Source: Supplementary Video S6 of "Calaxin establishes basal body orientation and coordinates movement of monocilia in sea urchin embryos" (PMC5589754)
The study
Embryos of the Japanese sea urchin Hemicentrotus pulcherrimus carry motile cilia, one per ectodermal cell, and swim with them. Calaxin is a calcium sensor protein associated with outer arm dynein, known from work on sperm flagella. The authors inject a morpholino against calaxin into eggs and examine the embryos' swimming and cilia.

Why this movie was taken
It is the knockdown half of a swimming comparison; Video S5 shows normal embryos of the same age. These embryos received 2 mM calaxin morpholino and are 24 hours post fertilization. By the methods, swimming embryos were filmed in seawater in BSA-coated plastic dishes at 25 °C, through a binocular microscope with a digital camera. Single panel, embryos bright on a dark background, with no fluorescent marker; individual cilia are not the subject at this magnification. The movie plays at real time. No clock or scale bar is visible in the supplied frames, and the frame interval is not stated.

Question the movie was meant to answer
How do embryos injected with calaxin morpholino move, if at all, in path and speed?

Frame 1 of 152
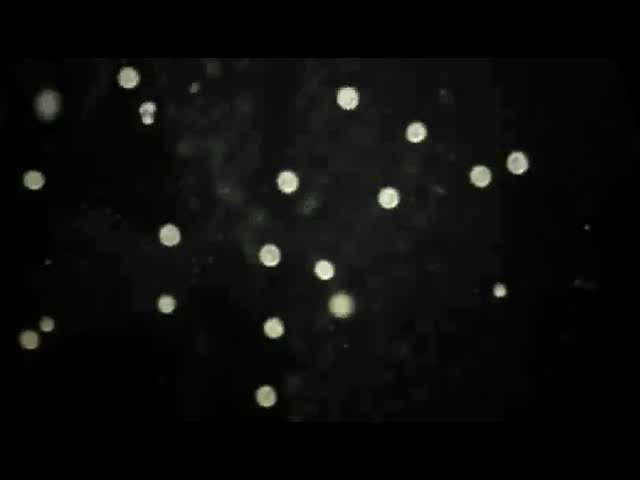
Each bright sphere is a 24-hour sea urchin embryo, probably a hatched blastula to early gastrula, with an ectodermal wall one cell thick around a fluid-filled cavity. Each ectodermal cell bears one motile cilium. In normal embryos, dynein arms slide the axoneme's doublet microtubules to bend each cilium, and the combined, similarly directed strokes push water backward, so the embryo swims animal pole first while rotating about its axis. Calaxin sits with outer arm dynein and, in sperm flagella, tunes its activity to calcium and so shapes the bend. The morpholino blocks new calaxin synthesis, although maternal protein could persist. Whole-embryo movement therefore tests whether these cilia still generate enough organized thrust without normal calaxin levels.

At the start, most embryos are compact and round with smooth outlines, so the knockdown has not grossly disrupted the body in most of them. They lie scattered and mostly separate. A few are blurred, so they probably sit at another depth, which could mean swimming or just suspension. Several smaller bodies and one two-lobed body may be damaged or abnormal embryos, whose poor movement would say little about calaxin. One frame cannot show whether any embryo is moving, and the cilia are not resolved.

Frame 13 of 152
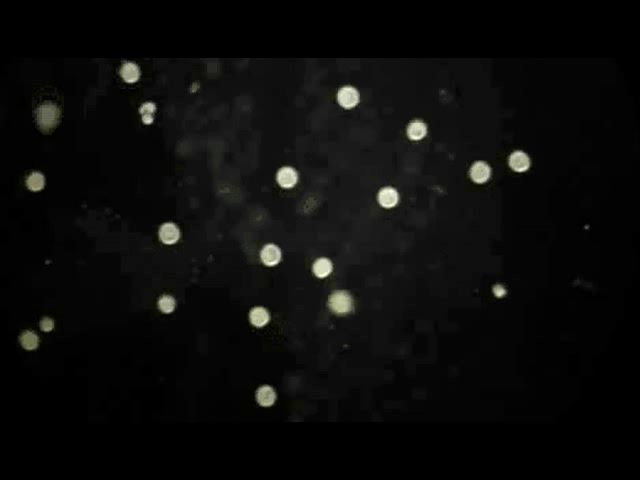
Cilia in at least some knockdown embryos still generate thrust, but it moves them very unequally. One embryo in the lower centre travels nearly its own diameter, curving as it goes and covering more ground late in the interval, while the embryo below it stays put. The blurred embryo at the upper left moves about half a diameter in nearly the opposite direction, so it is off the focal plane and moving, not merely resting there. Shared water flow would hardly produce such different paths, which makes ciliary propulsion the likely cause.

Several others shift only a fraction of a diameter, and weak drift could explain some of that. One slightly oval embryo near the centre changes its tilt while barely advancing, suggesting rotation without much forward progress. Residual calaxin, or dynein working without it, could sustain beating. Weak or poorly aligned strokes might explain the slow embryos, but so could attachment to the dish or poor health. The small and two-lobed bodies hardly move.

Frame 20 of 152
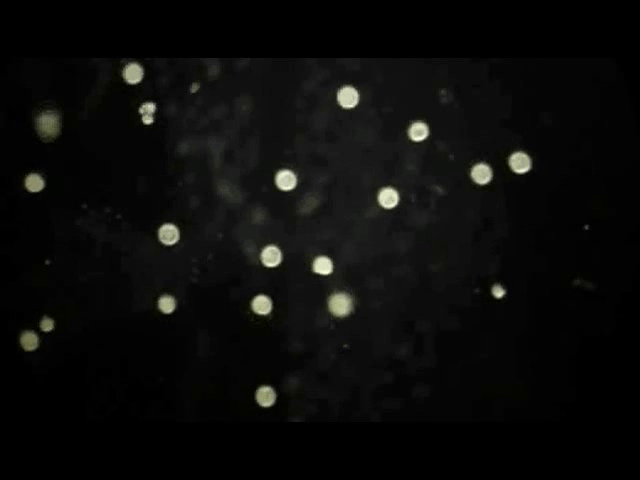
The same two embryos stand out again, so their cilia deliver sustained thrust rather than brief bursts. The lower-central embryo advances about half a diameter at an even pace, starting almost directly away from the lowest embryo and curving toward its blurred neighbour. The blurred embryo at the upper left moves about a third of a diameter in almost the opposite direction. A gradual veer is what uneven thrust around the body would produce, although normal embryos can also curve.

The slightly oval embryo near the centre reorients its flattened side while advancing only a small fraction of a diameter, which supports the idea that its cilia still produce torque but little net forward push. Embryos on its right shift by small, unequal amounts, which fits weak individual propulsion at least as well as a shared drift. The lowest embryo and the small bodies stay essentially in place, so they may have settled on the dish. Beating therefore persists in some knockdown embryos, but whether low calaxin causes the sluggishness needs the normal embryos for comparison.

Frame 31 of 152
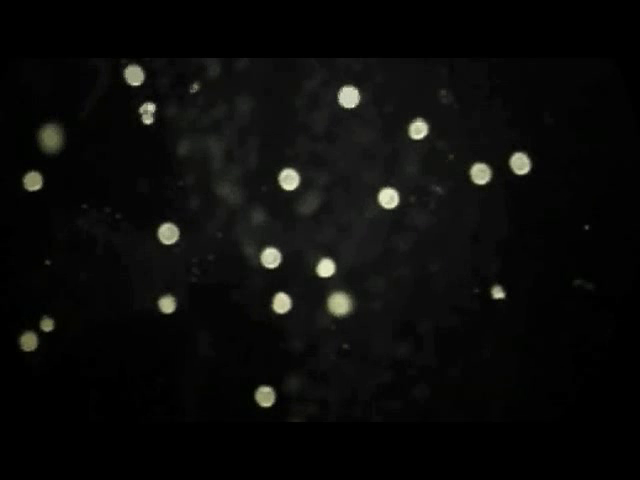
The most active knockdown embryo keeps swimming, so its cilia still produce directed thrust, but its heading keeps bending the same way. The lower-central embryo advances just under one diameter at a steady pace, first bearing slightly away from the lowest embryo and then back, closing on its blurred neighbour. Its heading swings by roughly 90 degrees, continuing the curve it has followed from the start. Unbalanced thrust around the body could produce such an arc. The blurred upper-left embryo continues its own course by about two-thirds of a diameter, still out of focus.

The oval embryo near the centre stays within a fraction of a diameter while its long axis swings steadily round in one direction, consistent with turning about an axis close to the line of sight. Several others shift only slightly and in different directions, which makes uniform drift a weaker explanation and weak individual propulsion more plausible. The lowest embryo remains in place; its cilia could be still, or beating while it is stuck.

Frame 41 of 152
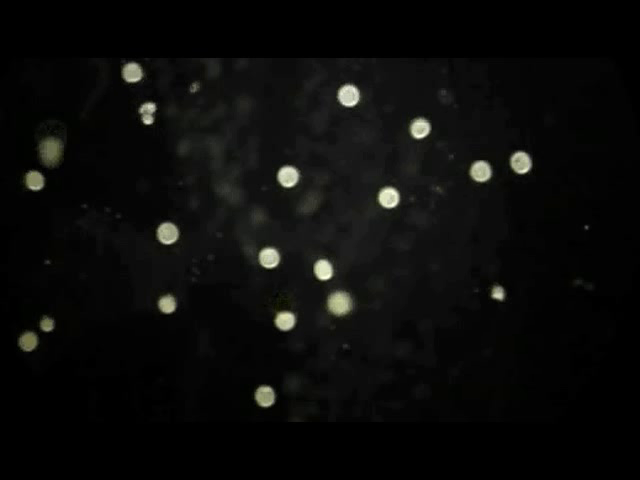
The most active knockdown embryo continues through a tight arc while its cilia keep up a steady thrust. The lower-central embryo starts out obliquely toward its blurred neighbour, bends away toward the lowest embryo and finally edges slightly back, covering nearly one diameter without an obvious change of pace. It turns well short of contact, so a collision is not the cause; uneven thrust around the body or a tilted swimming axis is more likely.

The blurred upper-left embryo advances about half a diameter. The two now run roughly parallel, but shared flow is still unlikely because embryos around them barely move or creep the opposite way.

The oval embryo near the centre has now turned once round, clockwise as viewed, and come back almost exactly to where it began, on an orbit only about a fifth of its diameter wide. Such a closed pivot in the image plane means its cilia beat and produce torque, while its push is either too balanced to carry it away, blocked by a surface, or directed along the line of sight. The lowest embryo and the two-lobed body stay put, which leaves ciliary failure, attachment and poor health unresolved.

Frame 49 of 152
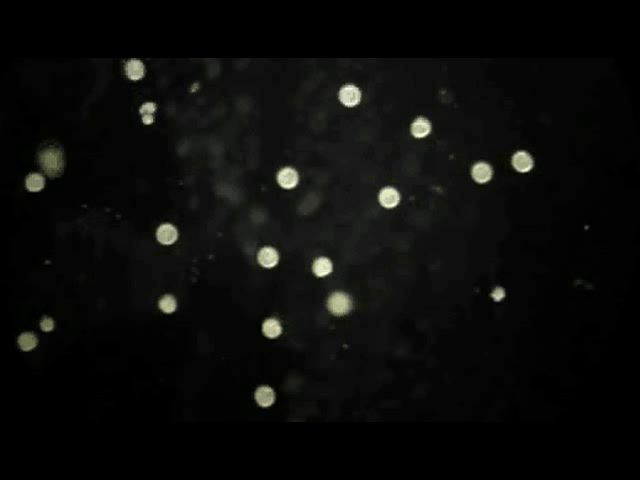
The most active knockdown embryo closes its first full loop, so its cilia are driving it in a circle rather than along a straight path. The lower-central embryo first heads obliquely toward the lowest embryo, then bends the same way as before until it moves sideways, away from the blurred neighbour it had been approaching. It covers about two-thirds of a diameter without stopping and is back within a fraction of a diameter of where it stood at frame 1, having turned clockwise throughout. A turn held through a whole circle suggests a lasting imbalance of thrust around the body, or a tilted swimming axis, more than random veering. Whether calaxin loss causes it needs the control embryos.

The blurred upper-left embryo advances nearly half a diameter toward an embryo that keeps its place, while the uppermost embryo creeps about a fifth of a diameter away from the two-lobed body. The oval embryo continues its clockwise pivot, its long axis swinging round with little advance. Most others barely shift, so effective propulsion over any distance remains confined to a few.

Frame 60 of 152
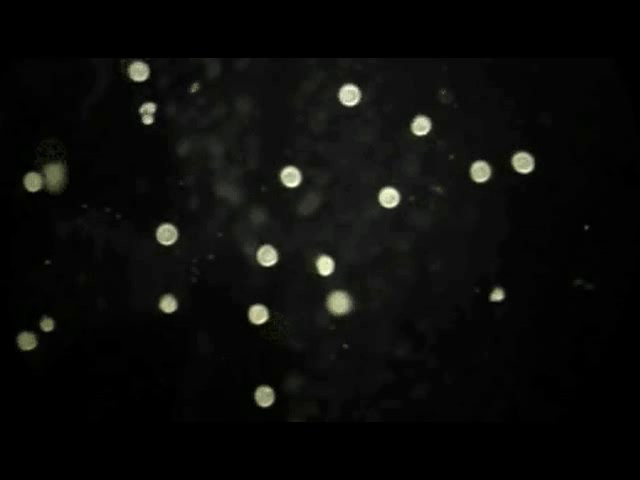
The most active knockdown embryo starts a second lap along the same track, so its thrust is biased in a stable way. The lower-central embryo starts out sideways, away from its blurred neighbour, bends obliquely and ends up heading directly away from the lowest embryo, covering about nine-tenths of a diameter without pausing. A turn held this long strengthens the case for a lasting thrust imbalance or a tilted swimming axis over random veering. A helix seen nearly end-on remains possible, and circling near a surface can also occur in healthy swimmers.

The blurred upper-left embryo advances about two-thirds of a diameter and comes alongside its nearly stationary neighbour, probably passing at another depth. The oval embryo's flattened side swings further round in the same sense, again with little advance. The small irregular body at the far right changes profile in place, so it may be turning too; being stationary need not mean its cilia are still. Most others shift by a fifth of a diameter or less.

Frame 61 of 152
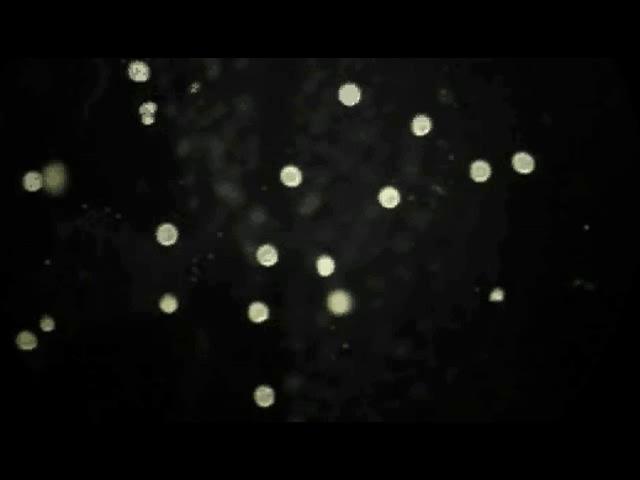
The knockdown embryos show no new behaviour across this single-frame step, but the active ones keep moving as before. The lower-central embryo advances about a tenth of its diameter directly away from the lowest embryo. That matches its earlier average of roughly one diameter per eleven or twelve frames, so its cilia are probably beating continuously rather than in stop-start bursts. The step is too short to show any change in its turning rate. The blurred upper-left embryo shifts barely at all beside its stationary neighbour, in line with its slower pace.

The rest, including the oval embryo near the centre, hold position within the flicker between frames. The surface texture of many embryos changes at the same instant, which is a video compression effect and not evidence of rotation or altered tissue. Their stillness over so brief a step says nothing about whether their cilia are beating.

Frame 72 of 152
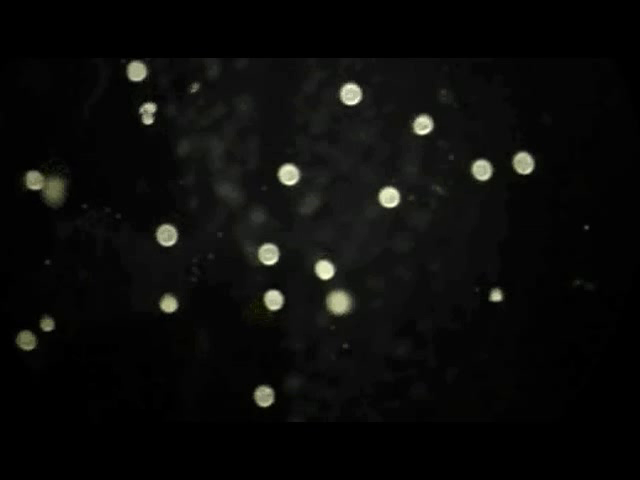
The most active knockdown embryo continues its second lap, so its cilia are still producing steady but unbalanced thrust. The lower-central embryo starts out directly away from the lowest embryo, then bends smoothly until it heads sideways toward its blurred neighbour, covering about nine-tenths of a diameter at an even pace. That neighbour has not moved, so the embryo is turning under its own power. This is another quarter turn, halfway round the second lap. A tight loop without a pause favours a persistent asymmetry in stroke strength or direction, or a strongly tilted axis, although a helix seen nearly along its axis is not excluded.

The blurred upper-left embryo moves about two-thirds of a diameter past its neighbour, which shifts by only about a tenth, so they probably pass at different depths. The oval embryo swings through another part of its clockwise pivot and stays on the same small orbit. The uppermost embryo turns slightly back on itself, as it also did before frame 41, so its creep is beginning to look like a chain of small loops; its cilia therefore probably still beat.

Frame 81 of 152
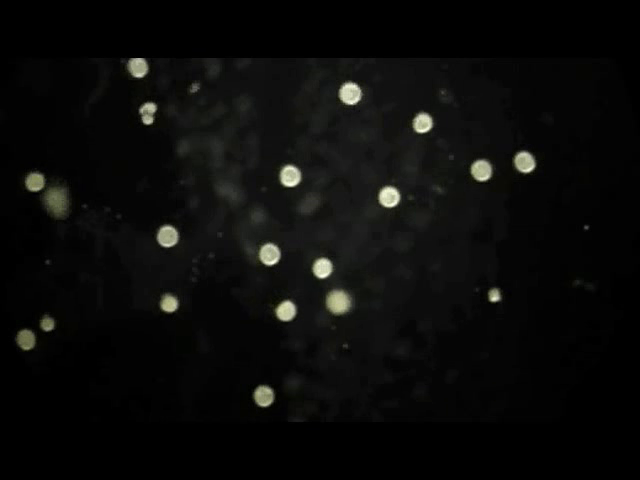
The most active knockdown embryo is repeating its loop, so whatever biases its ciliary thrust is persistent. The lower-central embryo starts sideways toward its blurred neighbour, then bends until it heads mostly toward the lowest embryo, covering about three-quarters of a diameter without pausing. That is another turn in the same direction at about 8 degrees per frame, the rate it has held since it began moving. Such a steady turning rate fits a fixed imbalance in stroke strength or direction, or a tilted axis, better than intermittent changes in beating. Whether lost calaxin causes the bias is still open.

The blurred upper-left embryo moves nearly half a diameter and clears its nearly stationary neighbour, becoming slightly fainter, so it is probably changing depth. The oval embryo swings its long axis with hardly any advance, again consistent with rotation that yields little net push. The uppermost embryo swings about a sixth of a diameter farther from the two-lobed body, while most others barely shift.

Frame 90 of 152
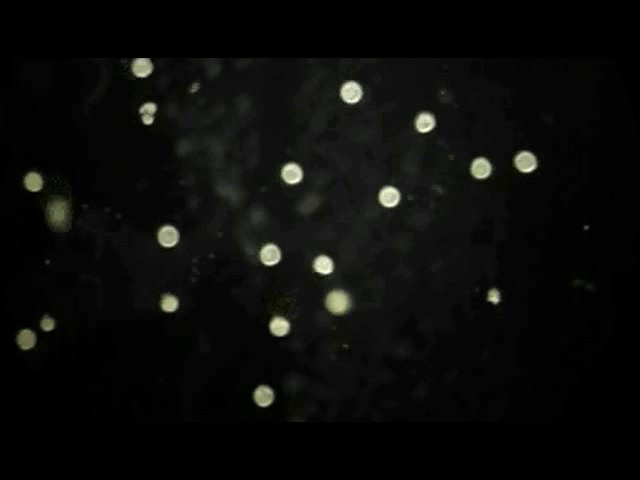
The most active knockdown embryo nears the end of its second circuit, so its cilia keep producing the same biased thrust. The lower-central embryo first heads almost straight toward the lowest embryo, then bends obliquely away from its blurred neighbour, covering about three-quarters of a diameter without stopping. The bend has the same sense and the same rate, about 8 degrees per frame, and repeats the heading sequence seen between about frames 36 and 45. The faint speckle in its wake is a compression residue, not shed tissue.

The blurred upper-left embryo swims on by about half a diameter. The oval embryo brings its flattened side to face its blurred neighbour, as it did near frames 20 and 52, so one full turn takes it about 34 frames; it moves only about an eighth of a diameter along its small orbit. The uppermost embryo starts another small loop. The small body at the far right also changes profile in place, probably turning. Most others barely move.

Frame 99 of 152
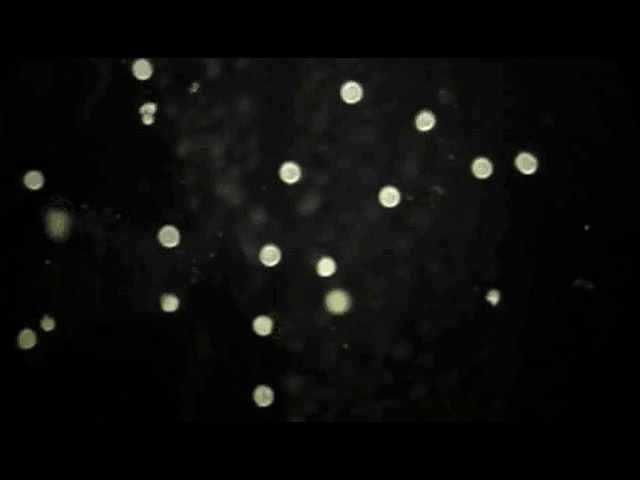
The most active knockdown embryo closes its second loop and retraces the track again, so its thrust bias is stable over two circuits. The lower-central embryo starts mainly sideways, away from its blurred neighbour and slightly toward the lowest embryo, then bends until it is also heading away from the lowest embryo. It covers about three-quarters of a diameter without pausing. It was last moving sideways like this near frame 49, so a full turn takes about 46 frames, round a circle whose centreline is only about 1.2 embryo diameters across. Its two laps overlie each other to within a small fraction of a diameter, which leaves little room for bulk flow at its depth. Such tight, repeatable circling suggests a stable asymmetry in ciliary strokes or a strongly tilted swimming axis, though its cause is still unknown.

The blurred upper-left embryo keeps its course for nearly another half diameter. The oval embryo continues its clockwise pivot, moving about an eighth of a diameter along its small orbit. Others make only small shifts in differing directions.

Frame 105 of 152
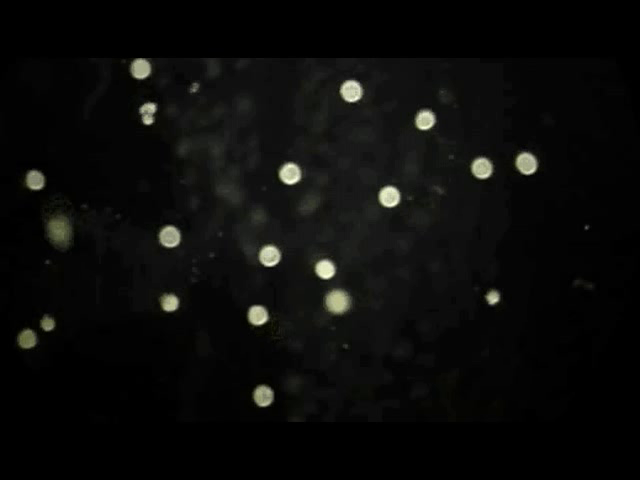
The most active knockdown embryo begins its third circuit, its cilia still pushing evenly but off balance. The lower-central embryo starts obliquely, away from both its blurred neighbour and the lowest embryo, then bends until it heads mostly away from the lowest one. It covers about half a diameter in six frames, its usual pace, and its heading matches the one it held near frame 59. The turning period of about 46 frames therefore still holds, which again points to a stable stroke asymmetry or tilted axis.

The blurred upper-left embryo continues by about a quarter of a diameter. The oval embryo swings its long axis while moving about a tenth of a diameter toward the blurred embryo beside it, which is simply the returning half of its small orbit. The small body at the far right loses its pointed profile in place, probably by turning, so some nearly stationary bodies apparently still have beating cilia. The lowest embryo remains fixed.

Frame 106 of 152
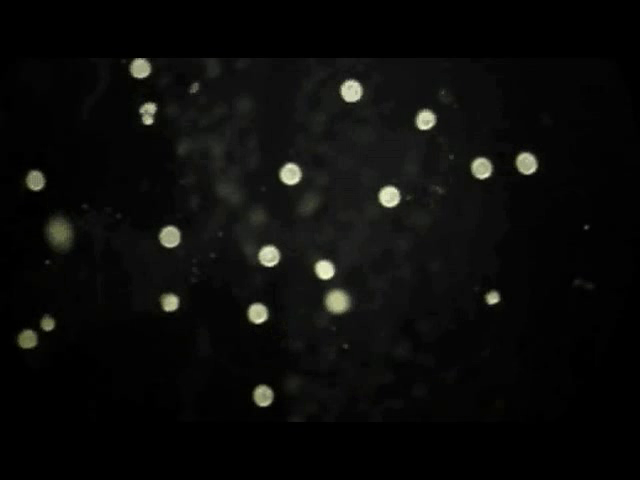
The knockdown embryos show no new behaviour over this single-frame step, and the most active one keeps swimming as before. The lower-central embryo advances about a tenth of its diameter almost directly away from the lowest embryo, its usual pace, so its cilia are probably still beating without a break. It took a nearly identical step at frame 61, 45 frames earlier, which fits the turning period of about 45 frames, although one step gives only a rough heading.

The blurred upper-left embryo appears slightly farther along its course, but its outline is redrawn as compression residue clears, so this step cannot be used to judge its speed or tilt. The other embryos, including the oval one, hold position within the flicker. Their surface texture sharpens all at once, again from compression and not from rotation, and so brief a stillness does not show whether their cilia are beating.

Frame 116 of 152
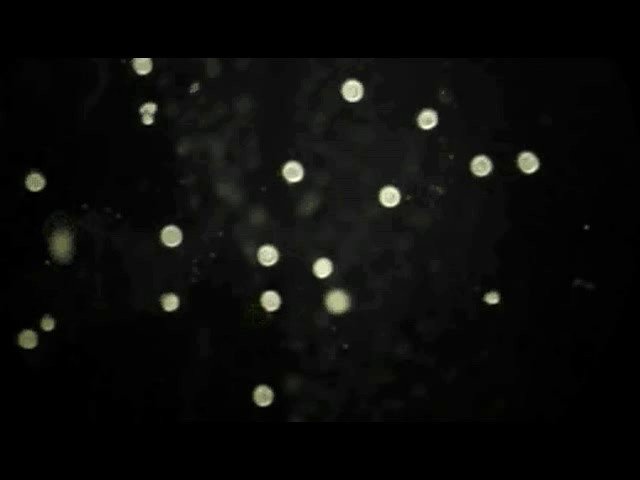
The most active knockdown embryo repeats the turn it made one circuit earlier, so its cilia still produce strong but unbalanced thrust. The lower-central embryo starts almost directly away from the lowest embryo, then bends until it heads sideways toward its blurred neighbour, covering about four-fifths of a diameter at a fairly even pace. It made the same quarter turn between frames 61 and 72, which supports the period of about 46 frames. Such regularity favours a stable stroke asymmetry or tilted axis over cilia that start and stop.

The blurred upper-left embryo advances about half a diameter; the faint halo behind it is compression residue. The oval embryo swings its long axis further clockwise and moves about a tenth of a diameter along the far side of its small orbit, now away from its blurred neighbour. It is not drifting to and fro but pivoting about a nearly fixed point, about three full turns so far, so its cilia supply steady torque without sustained travel. The small far-right body flattens in profile in place, again probably turning, while the lowest embryo stays fixed.

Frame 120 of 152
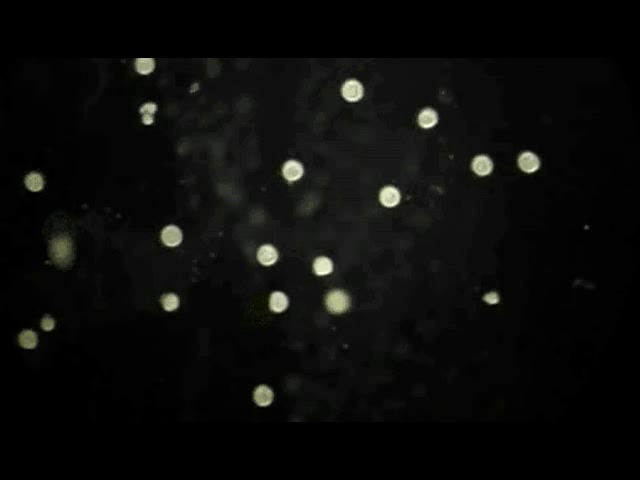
The most active knockdown embryo keeps to its loop, its cilia pushing without a break. The lower-central embryo runs nearly sideways toward its blurred neighbour at an even pace, covering about a third of a diameter and bending steadily toward the lowest embryo. It passed the same phase one circuit ago, around frames 70 to 74, so the repeat still fits a fixed thrust asymmetry or tilted axis. Its trailing side now looks flatter. Normal embryos swim animal pole first and flatten their vegetal plate as gastrulation begins, so this could be the vegetal end, but rolling or a compression edge could also explain it.

The blurred upper-left embryo advances about a quarter of a diameter. The oval embryo swings its flattened side while moving less than a tenth of a diameter along its orbit. The small far-right body regains its pointed profile in place, supporting slow turning. The lowest embryo stays fixed.

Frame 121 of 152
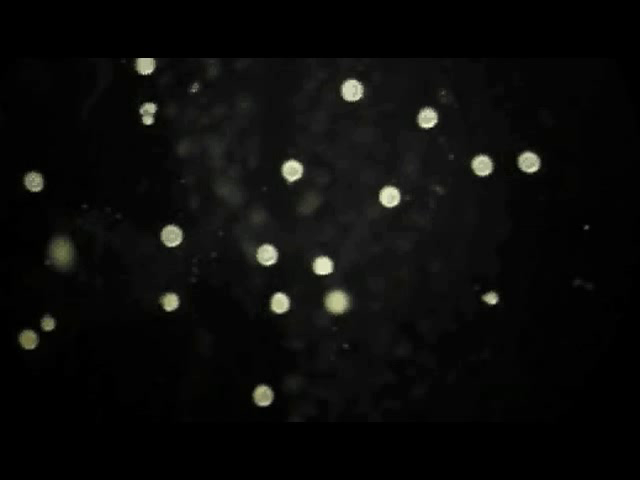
The knockdown embryos do nothing new over this single-frame step, and the most active one is still under way. The lower-central embryo advances about a tenth of its diameter, obliquely toward both its blurred neighbour and the lowest embryo. This matches its usual pace and the bend that was just beginning, so its cilia are probably still beating with the same thrust bias.

Its trailing side now looks rounder, within a slightly elongated outline. Because the whole image is refreshed at this frame, the flat edge I described at frame 120 was probably at least partly a compression edge and is weak evidence for a vegetal plate.

The blurred upper-left embryo's halo vanishes in the same refresh, so its apparent shift and change of shape cannot be read as swimming or tilting. The oval embryo keeps its flattened side and position, and the others hold still within the flicker, which over so short a step does not show whether their cilia are beating.

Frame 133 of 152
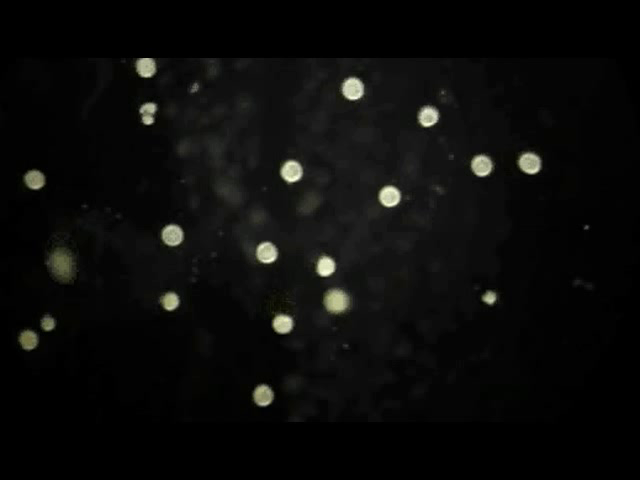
The most active knockdown embryo rounds the same part of its loop for another circuit, so its cilia still deliver continuous, lopsided thrust. The lower-central embryo starts obliquely toward its blurred neighbour and the lowest embryo, bends until it heads straight toward the lowest one midway, and ends veering away from the neighbour. It covers about one diameter at an even pace. It last headed straight toward the lowest embryo about 46 frames earlier, so the turning period holds, again favouring a fixed stroke asymmetry or tilted axis.

The blurred upper-left embryo keeps its course for about half a diameter. The oval embryo's flattened side swings from facing its blurred neighbour round by a third of a turn, while it moves about an eighth of a diameter along its orbit: torque without much net push. The small far-right body rounds up in place, probably turning. The uppermost embryo edges slightly back toward the two-lobed body, as it has once in each of its small loops; the loops advance along a line, so it rotates and creeps forward at the same time, a sign of active cilia.

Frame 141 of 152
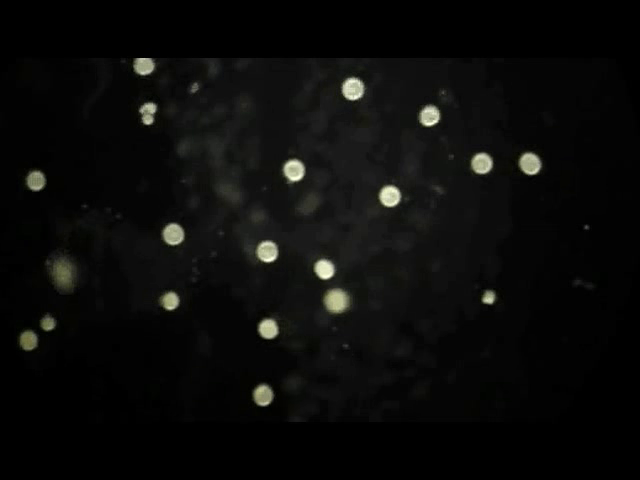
The most active knockdown embryo enters the sideways part of its loop again and completes a third circuit, so its cilia maintain the same lopsided thrust. The lower-central embryo starts obliquely away from its blurred neighbour and toward the lowest embryo, then bends steadily in its usual direction until it runs sideways, covering about two-thirds of a diameter without pausing. It passed through this heading in the mid-90s, so the period of about 46 frames still holds, which favours a stable stroke asymmetry or tilted axis. Several embryos shift slightly the opposite way, but the lowest embryo and the two-lobed body do not, so these are more probably separate small movements than a common drift.

The blurred upper-left embryo advances about a third of a diameter. The oval embryo pivots further clockwise while moving about a tenth of a diameter toward its blurred neighbour on its orbit. The small far-right body flattens in profile in place, and the lowest embryo stays fixed.

